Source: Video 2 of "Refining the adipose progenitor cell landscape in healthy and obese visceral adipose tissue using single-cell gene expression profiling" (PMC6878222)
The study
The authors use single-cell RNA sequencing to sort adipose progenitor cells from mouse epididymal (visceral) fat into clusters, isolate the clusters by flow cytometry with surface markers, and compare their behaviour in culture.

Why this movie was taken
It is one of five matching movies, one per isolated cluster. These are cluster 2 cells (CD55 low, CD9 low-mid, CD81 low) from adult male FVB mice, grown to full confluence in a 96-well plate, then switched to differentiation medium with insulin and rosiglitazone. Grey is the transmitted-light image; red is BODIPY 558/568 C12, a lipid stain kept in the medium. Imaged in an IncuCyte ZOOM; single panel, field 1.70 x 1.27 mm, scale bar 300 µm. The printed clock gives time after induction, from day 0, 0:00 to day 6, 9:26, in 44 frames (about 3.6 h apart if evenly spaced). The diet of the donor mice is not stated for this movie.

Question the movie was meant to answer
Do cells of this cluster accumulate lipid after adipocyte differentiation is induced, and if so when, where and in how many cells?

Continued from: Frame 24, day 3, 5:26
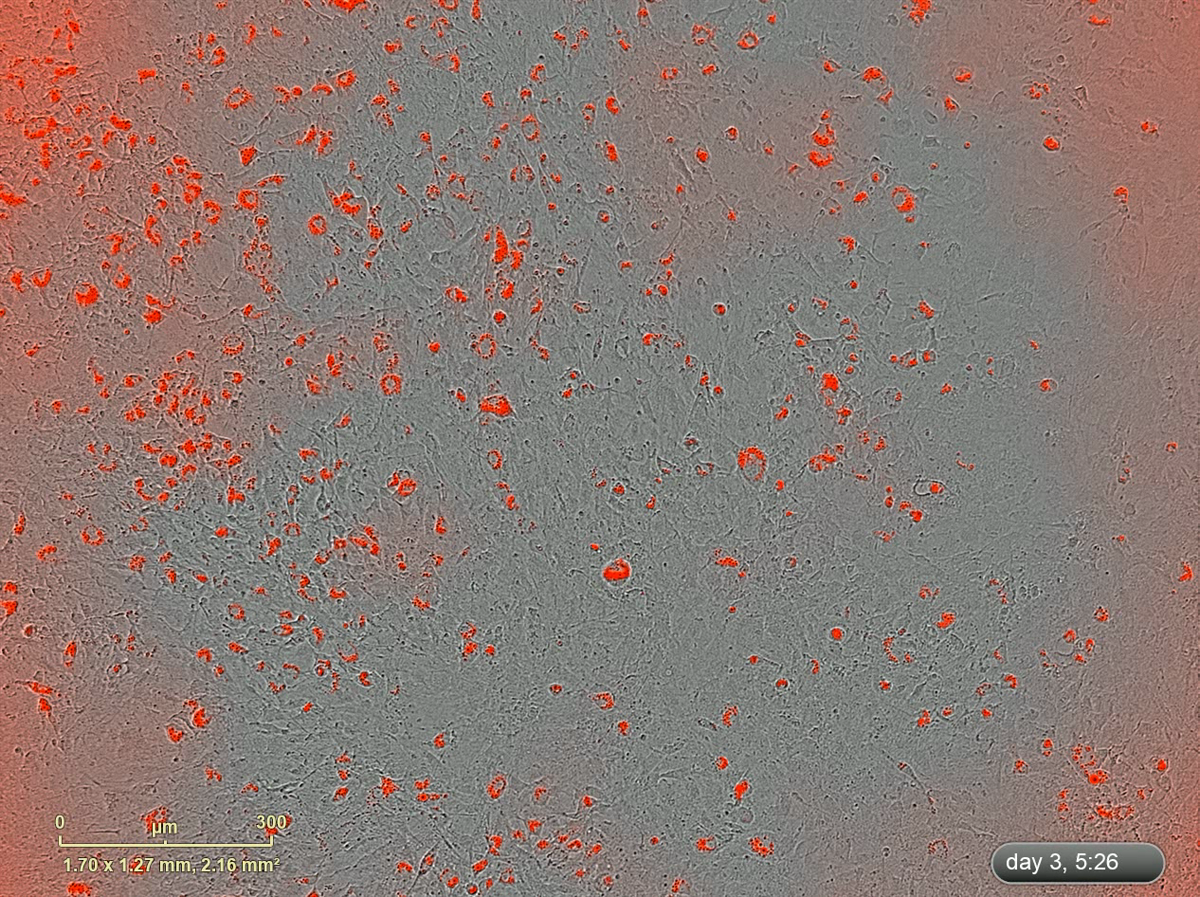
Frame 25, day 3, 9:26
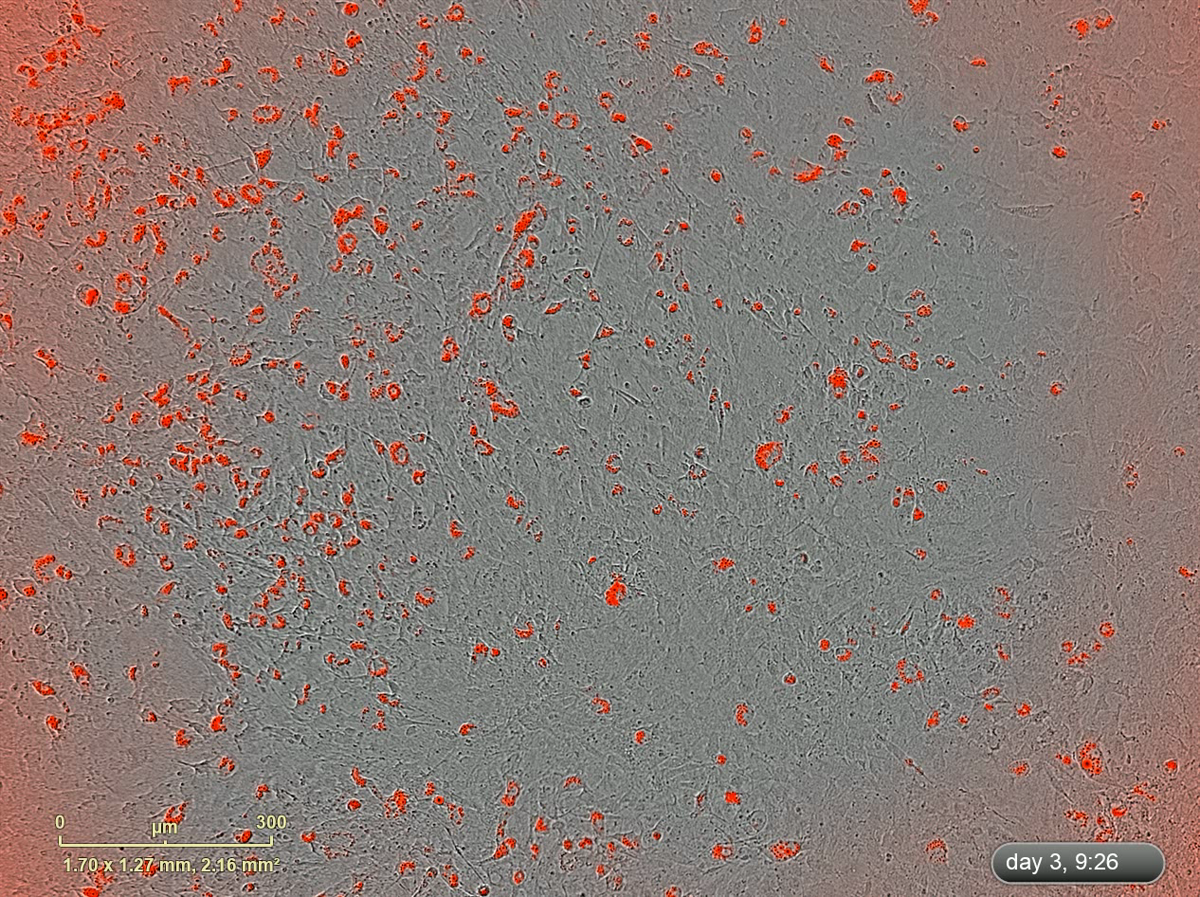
Compaction turns out to be reversible in at least some lipid-storing cluster 2 cells. The bright-edged body near the middle of the sheet has lost its rounded outline and now looks like an irregular, granular group of droplets. The dense mass left of centre has also loosened into uneven lobes. Meanwhile, a crescent-bearing cell near the left edge has rounded up, its lipid now packed to one side. My earlier reading of this compaction as a possible step in adipocyte maturation is therefore weaker: temporary loss of adhesion, or rounding for division, fits better, though no daughter pair is clear.

Filling continues without rounding as well. A broad, flat cell in the upper left, previously dotted with scattered droplets, now holds more of them around its periphery and interior, probably through continued fatty-acid uptake and esterification. Neighbouring rings shift by different amounts, so the sheet is still rearranging. Droplets remain small, recruitment appears modest, and many spindles stay unstained.

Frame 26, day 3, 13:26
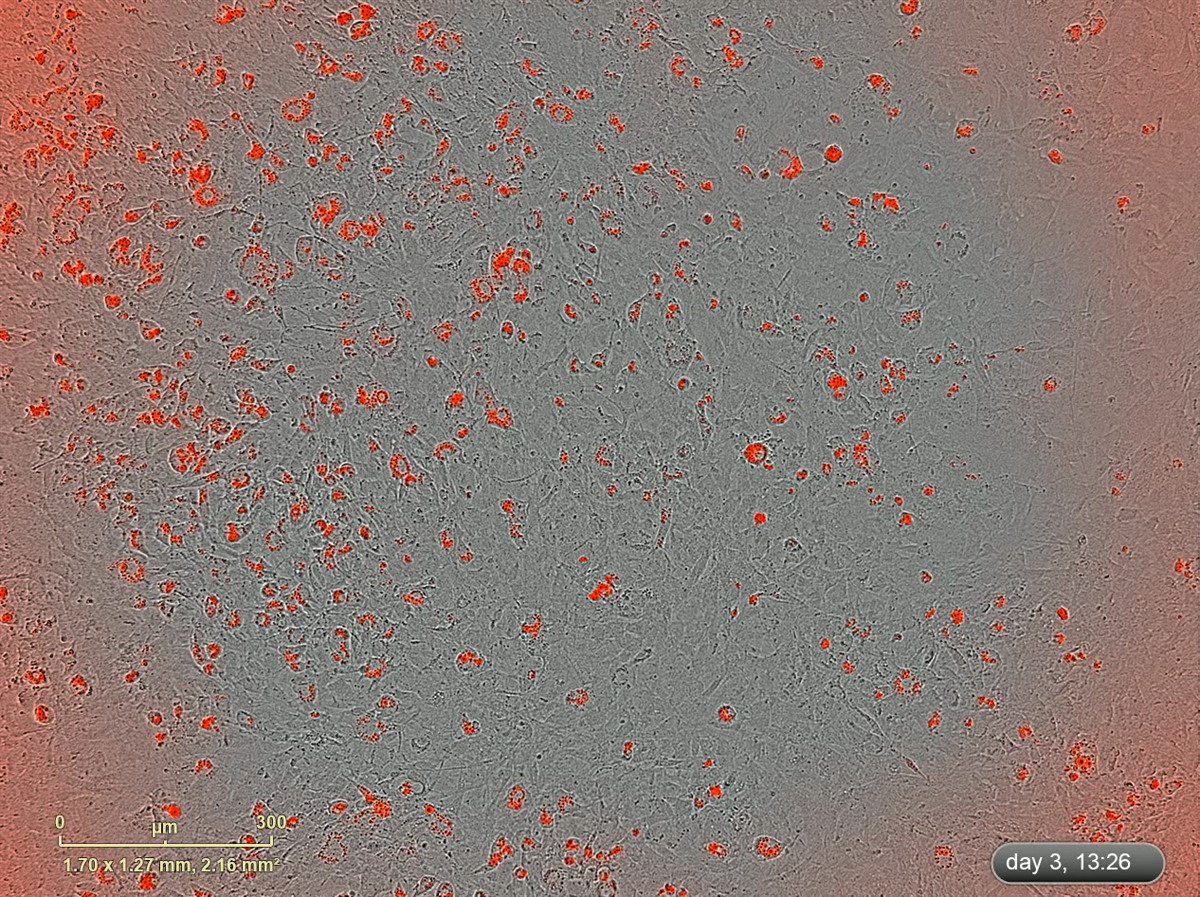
Lipid-storing cluster 2 cells mainly reorganise over these four hours, with no obvious new wave of recruitment. More of them now show broad, rounded outlines with separate droplets inside. The flat cell in the upper left still holds dispersed droplets, and another cell at left centre has a clear oval border around several droplet groups. Spreading of the cytoplasm, enlargement of droplets, or both could produce this. But the stained area falls by about a fifth while the number of loaded clusters barely changes and transmitted-light edges sharpen, so a change in focus or dye signal probably contributes. Lipid remains multilocular, with no convincing single large droplet.

Compaction continues in other cells: right of centre, a granular crescent becomes a rounded, densely stained body with a small clear centre. This supports cells changing shape out of step, probably through changing adhesion and cytoskeletal tension, rather than maturing along one fixed sequence. Upper left of centre, loaded cells that formed an elongated chain now cluster closely, so local rearrangement also persists. Many spindles between them remain unstained, so conversion is still partial.

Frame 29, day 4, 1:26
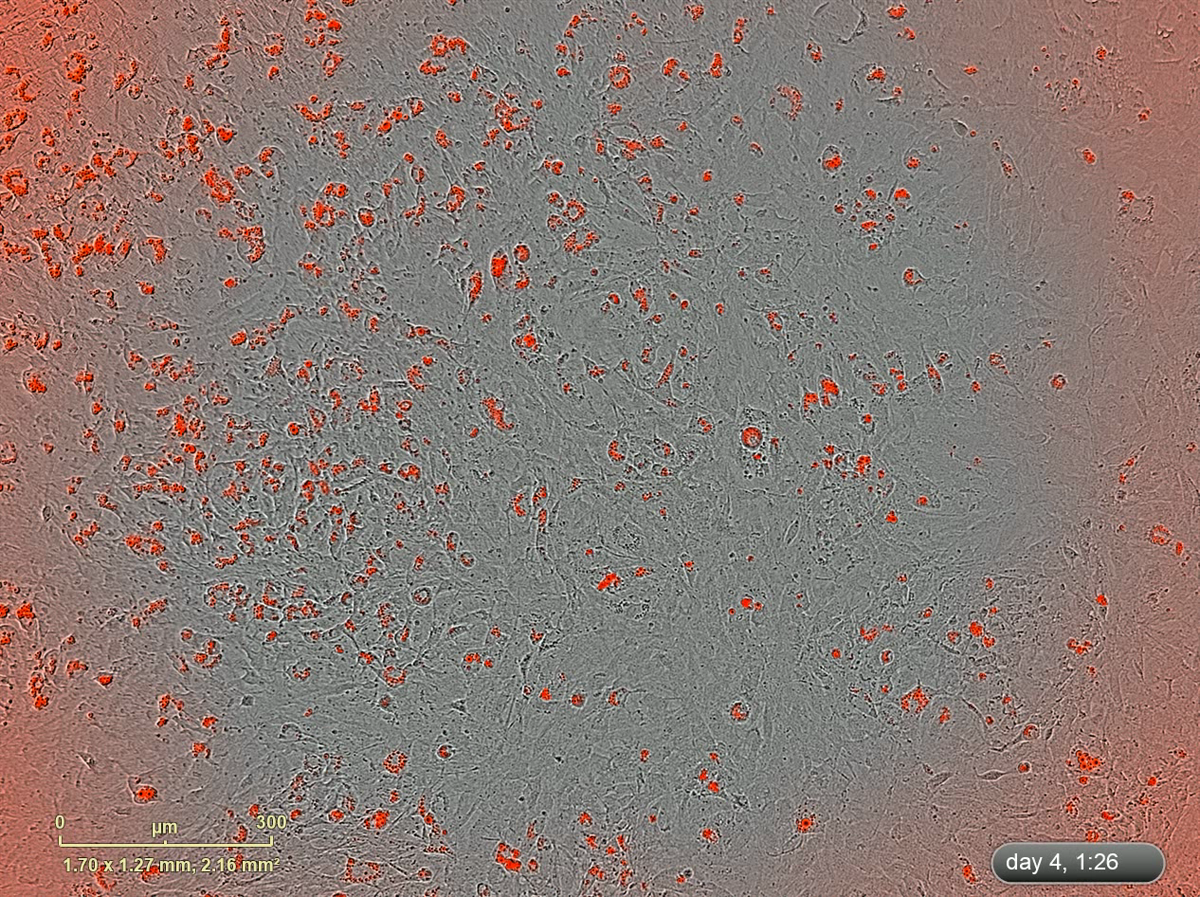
Cluster 2 cells spend these twelve hours packing and redistributing lipid, with only modest recruitment. The flat cell in the upper left, with droplets spread through its cytoplasm, gathers them into a dense arc by day 3, 17:26 and keeps a compact, hooked mass afterward. Its droplets were probably drawn toward one side of the nucleus by cytoskeletal transport or cell contraction. A neighbouring ring cell instead becomes thicker and coarser, consistent with droplet growth or fusion, though all these cells still look multilocular.

The compact body right of centre stays rounded with a small clear centre throughout. Mitotic rounding usually lasts about an hour, so division is an unlikely explanation for this cell; stable compaction, loose attachment or early degeneration remain possible. The tight group upper left of centre separates into elongated and rounded loaded cells, showing again that contacts are temporary. Storage remains densest on the left, with many unstained spindles between loaded cells.

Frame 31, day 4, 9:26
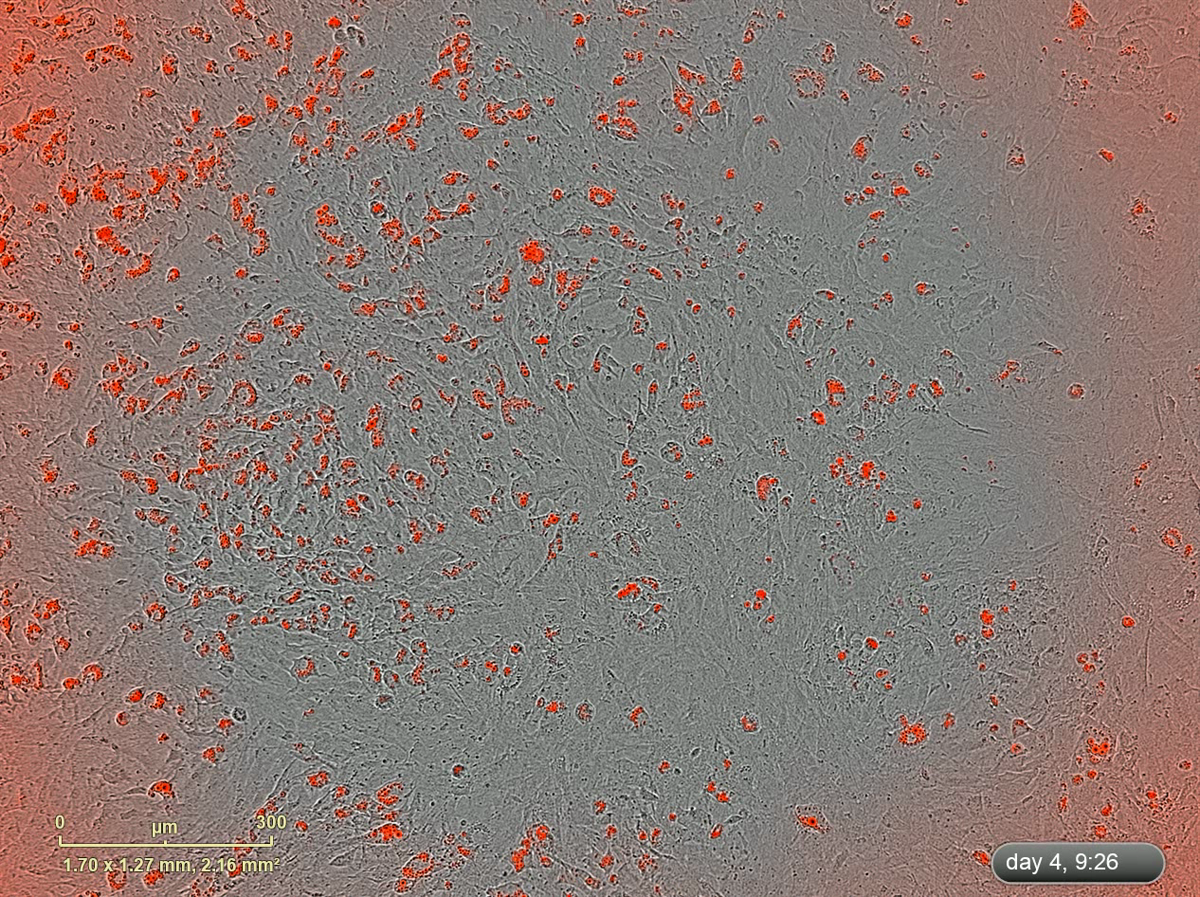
Lipid-storing cluster 2 cells keep reshaping and slowly filling over these eight hours, with no clear new wave of recruitment. The compact body right of centre opens: its closed ring becomes lobed by day 4, 5:26, then an irregular crescent beside a clear area, probably the nucleus. It therefore appears to have been a viable cell in prolonged, reversible contraction, which weakens my earlier suggestion of degeneration.

Upper left of the field's middle, two heavily loaded neighbours draw together and now form one dense, lobed mass. Contact or overlap is likelier than true fusion, which these images cannot establish.

Elsewhere, a broad cell near the upper edge spreads its droplets into a rosette around an unstained centre, and a flat cell near the right edge shows more stained droplets than before, consistent with continued uptake and esterification. Lipid remains multilocular. Many spindles are still unstained, so extra storage now seems to come mainly from cells already committed.

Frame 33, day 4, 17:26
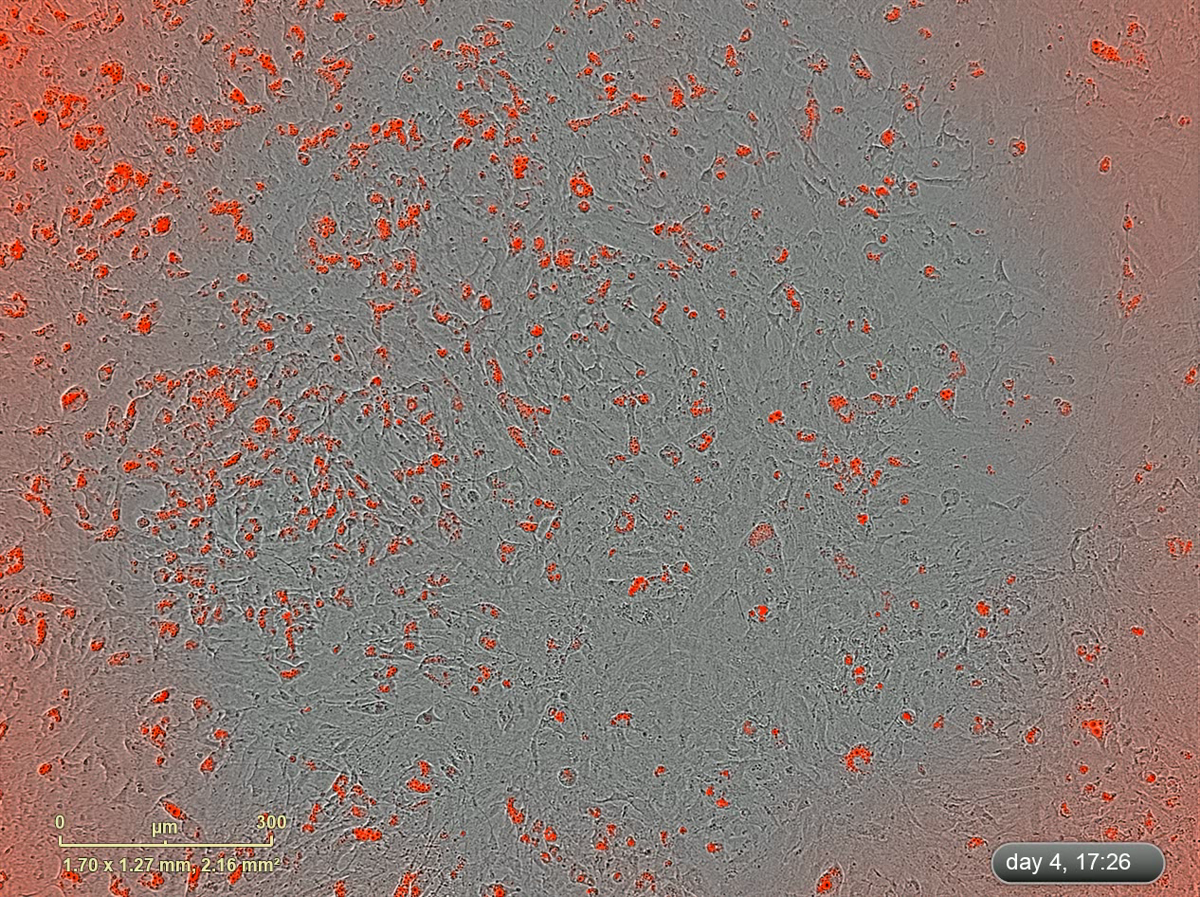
Lipid-storing cluster 2 cells mostly hold their fat and rearrange it over these eight hours, with no clear new wave of recruitment. The dense, lobed mass upper left of the middle loosens by day 4, 13:26 and then appears as several separate loaded bodies in a row. This supports temporary contact or overlap over true fusion.

The formerly compact cell right of centre keeps relaxing: its crescent gives way to finer, fainter puncta across a broader cell. Spreading would thin the signal without any loss of lipid, though some lipolysis or a focus change cannot be excluded. The rosette cell near the upper edge probably does the opposite, drawing into a narrow, elongated cluster. Droplet arrangement thus seems to follow cell shape, probably through cytoskeletal tension and transport, and is a poor measure of maturity.

At the left, loaded cells crowd into a patch with a sharper upper border, suggesting collective movement or sheet tension. Droplets remain multilocular, and many spindles are still unstained.

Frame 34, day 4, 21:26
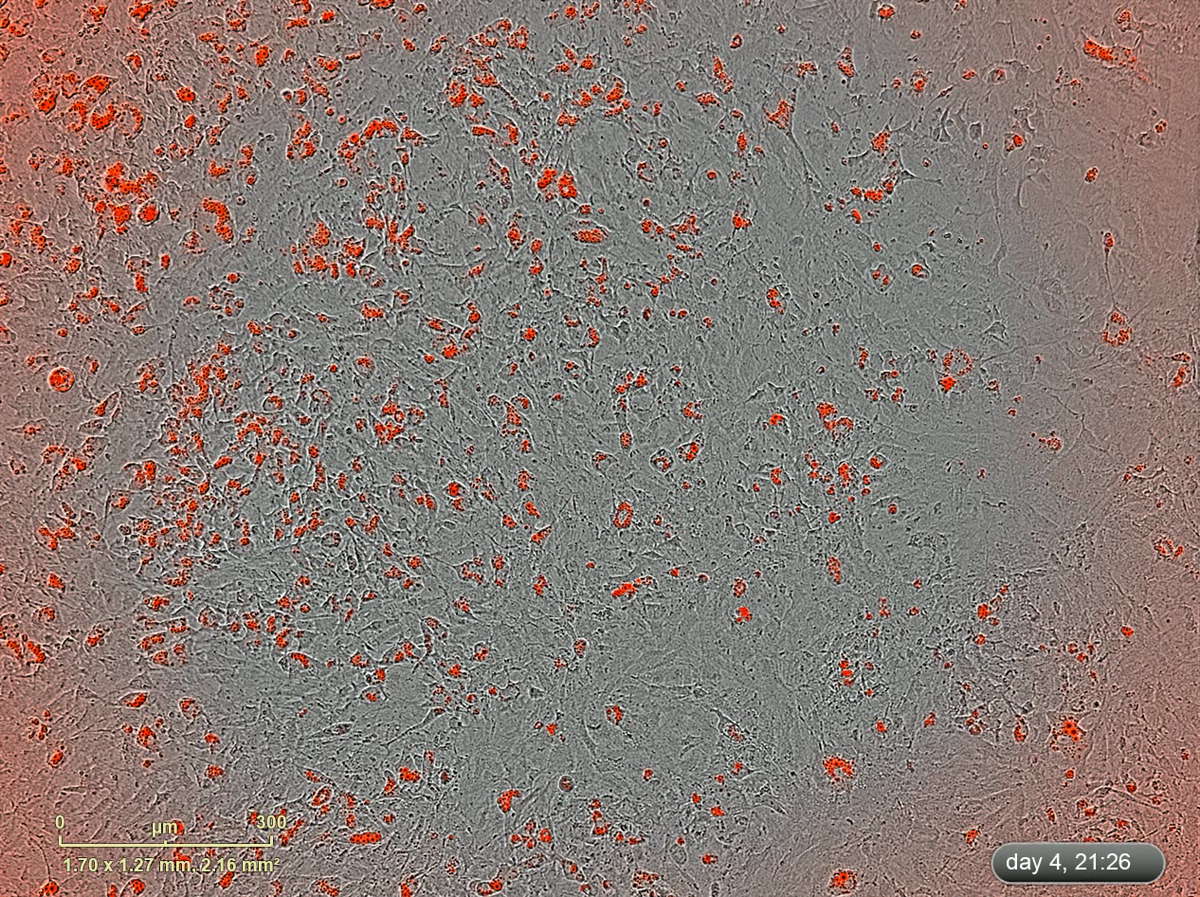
Lipid-storing cluster 2 cells keep changing shape and neighbours, with little sign of new recruitment over these four hours. The crowded patch at the left loses its sharper upper border, and its loaded cells now lie in looser, branching groups with spindles between them. That edge was therefore transient; my suggestion of collective movement is weaker, and local shifts in adhesion and tension would explain it as well. Just above, an open arc of loaded cells draws together into a tighter group.

Near the left edge, an oval loaded cell becomes a bright-edged sphere with its droplets retained inside. Given the reversals seen earlier, temporary rounding is plausible, but division or detachment cannot be excluded. A cell below the middle of the sheet keeps its droplet ring, so perinuclear arrangements can also persist. Droplets remain small and multiple, and many spindles are unstained, so neither single-droplet maturation nor complete conversion is evident.

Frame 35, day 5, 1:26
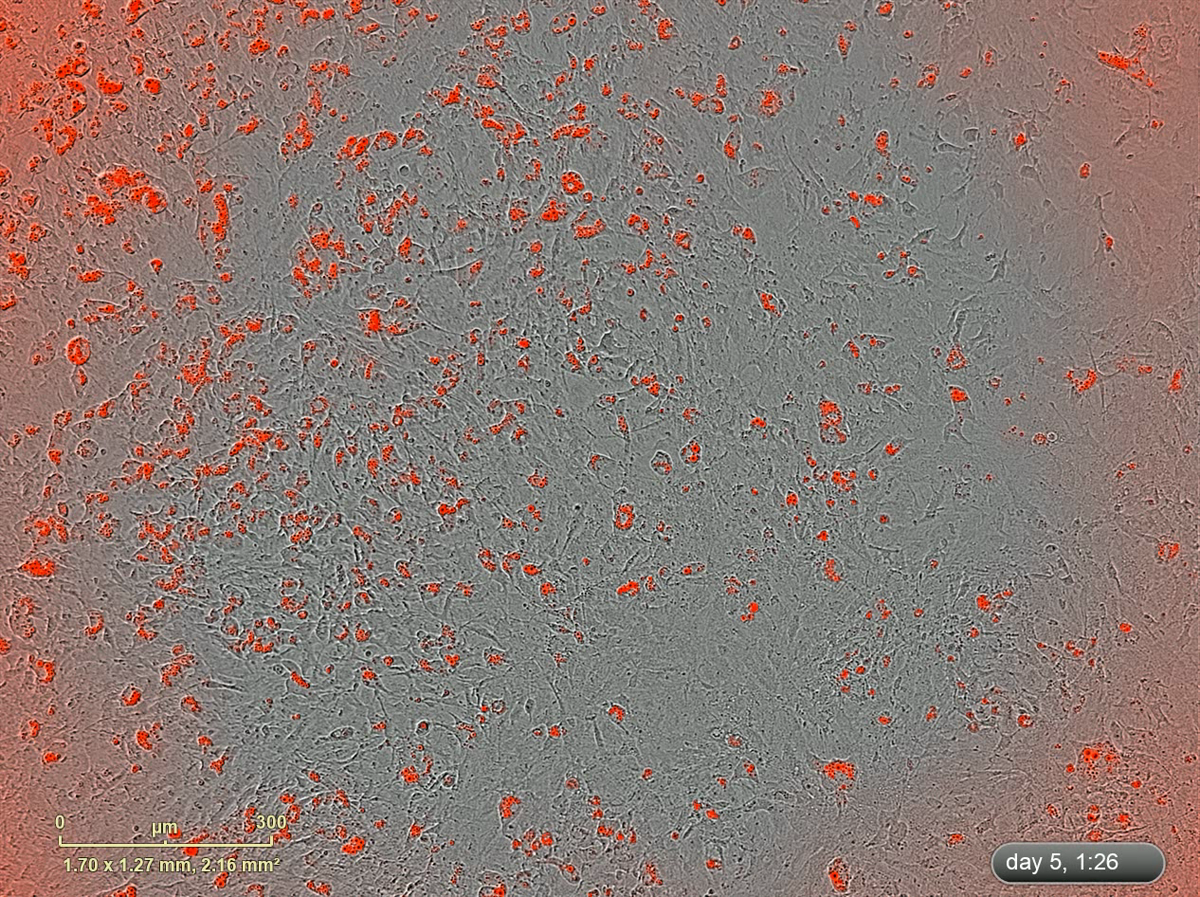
Lipid-storing cluster 2 cells mostly keep their fat while remodelling shape and contacts, with no clear new recruitment over these four hours. The bright-edged sphere near the left edge is still round and full of droplets, but has moved tens of micrometres. Brief mitotic rounding is therefore less likely; prolonged contraction with weakened adhesion fits better. A smaller loaded body now lies against it, but nothing shows that the two came from one division.

Cells elsewhere reshape in opposite directions. Above the sphere, a thick, curved loaded chain straightens into a narrow column, while a loaded cell farther right condenses into a dense body. Above the middle of the sheet, two touching loaded cells part: one keeps its droplet ring and the small loaded cell beneath it, while a loaded body just below and to its left is probably the former partner. That ring and the ring cell below the middle both persist, so perinuclear packing can be stable for hours even as contacts change. Lipid stays multilocular and many spindles remain unstained.

